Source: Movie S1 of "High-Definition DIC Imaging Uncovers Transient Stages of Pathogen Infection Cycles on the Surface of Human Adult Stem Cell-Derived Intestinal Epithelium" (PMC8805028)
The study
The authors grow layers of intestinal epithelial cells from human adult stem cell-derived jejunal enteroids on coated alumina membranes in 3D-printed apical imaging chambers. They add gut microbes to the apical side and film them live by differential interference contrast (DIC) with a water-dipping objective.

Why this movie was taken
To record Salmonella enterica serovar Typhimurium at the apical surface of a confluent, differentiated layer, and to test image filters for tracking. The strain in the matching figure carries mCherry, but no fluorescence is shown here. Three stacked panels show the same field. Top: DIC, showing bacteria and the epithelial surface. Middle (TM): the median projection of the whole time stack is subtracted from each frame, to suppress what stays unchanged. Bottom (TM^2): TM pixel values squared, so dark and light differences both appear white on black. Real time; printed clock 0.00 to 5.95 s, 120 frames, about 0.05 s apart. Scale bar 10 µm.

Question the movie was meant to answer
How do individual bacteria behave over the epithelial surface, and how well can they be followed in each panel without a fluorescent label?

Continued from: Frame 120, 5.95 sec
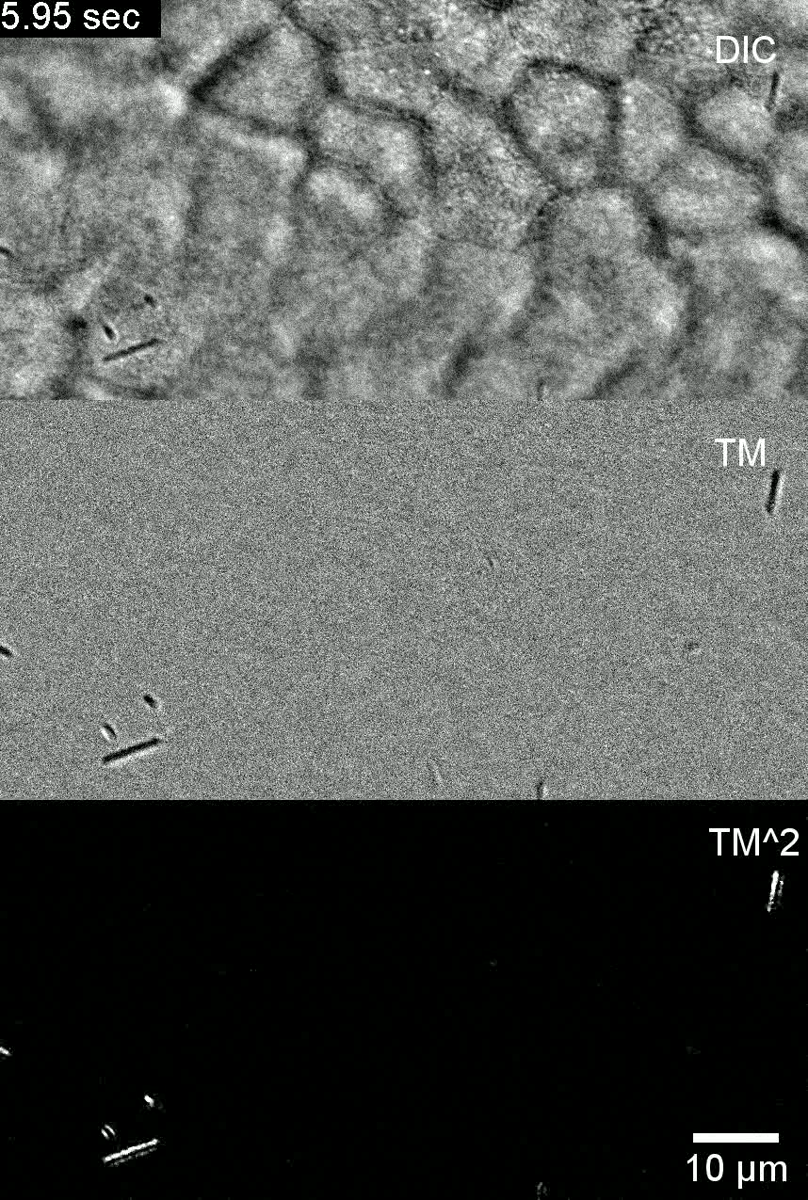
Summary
Salmonella reaches the enterocytes by swimming over their apical surface, probably driven by flagella, and only rarely holds there. The epithelium stays still for all 5.95 s (borders shift by less than 0.1 µm), with no ruffling or invasion visible. One short rod is already held at 0.00 s. It rocks, and at 2.70 s, as a swimmer brushes past, it is displaced about 1.3 µm and returns within 0.05 s, as a tethered cell would; otherwise it stays within about 0.6 µm of its place to the end.

Most others cross in under a second at about 80-135 µm/s, a few at 145-155. A kinked, possibly dividing rod makes only 40-60 µm/s (0.00-1.25 s), and a few others are as slow. Opposing headings at similar speeds argue against flow as the main drive. Swimmers sharpen, fade or reverse contrast, probably as they change depth. Paths that bend do so mostly clockwise, about six to one, one by about 115° before 1.75 s and one by about 130° from 4.30 to 5.05 s, as expected for flagellated cells near a solid surface (PMC4438609).

A defocused bacterium turns almost in place for over 4 s. By 4.85 s a second short rod, probably a different cell, appears near the held one and stays to the end.

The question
The movie answers partly. It clearly shows fast, mostly smooth swimming in many directions (0.70, 1.75, 3.55 s), with one rod held throughout and a second for about 1 s (5.95 s). Near-stops of one frame step also occur (1.60, 5.65 s). Reversible attachment, true docking and invasion cannot be distinguished, and depth is only inferred from focus.

Without a label, DIC shows attached bacteria best but blends swimmers into enterocyte borders. TM follows swimmers best (1.75, 3.55 s) but nearly erases the held rod. TM^2 gives clean, high-contrast detections, yet loses faint cells, splits flanks into stripes and fragments overlaps (three swimmers at 3.55 s). Crossings and 0.05 s sampling leave some identities uncertain.

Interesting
1. Many Salmonella swim at about 100 µm/s, against about 30 µm/s near host cells in other work (PMC3406100), while the kinked rod makes half that. Warm, rich medium could raise speed, and a bent body could add drag; division alone may not, since waist-bearing doublets swam as fast as single cells elsewhere, only straighter (PMC9325389). I am fairly sure of the difference, less of absolute speeds. Recalibrate scale and frame interval, track beads for flow, and compare motor mutants and labelled division stages.

2. The held rod rocks, and springs back when displaced at 2.70 s. An elastic anchor at a pole, fimbria or flagellum would explain the return; its own flagella, Brownian motion or neighbours could drive the rocking. Tethering is likely; the anchor is unknown. Label flagella, and compare paralysed, fimbrial and type III secretion mutants.

3. The second held rod settles about 6-7 µm from the first, apparently at the margin of the same enterocyte, and a passing swimmer nearly stops beside them. Local topography, mucus or receptors could favour landing there; in other work, near-surface swimming biases Salmonella toward protruding sites (PMC3406100). With two cells, chance is equally plausible. Map many landings against surface height and mucus over minutes, using mCherry to confirm identity.

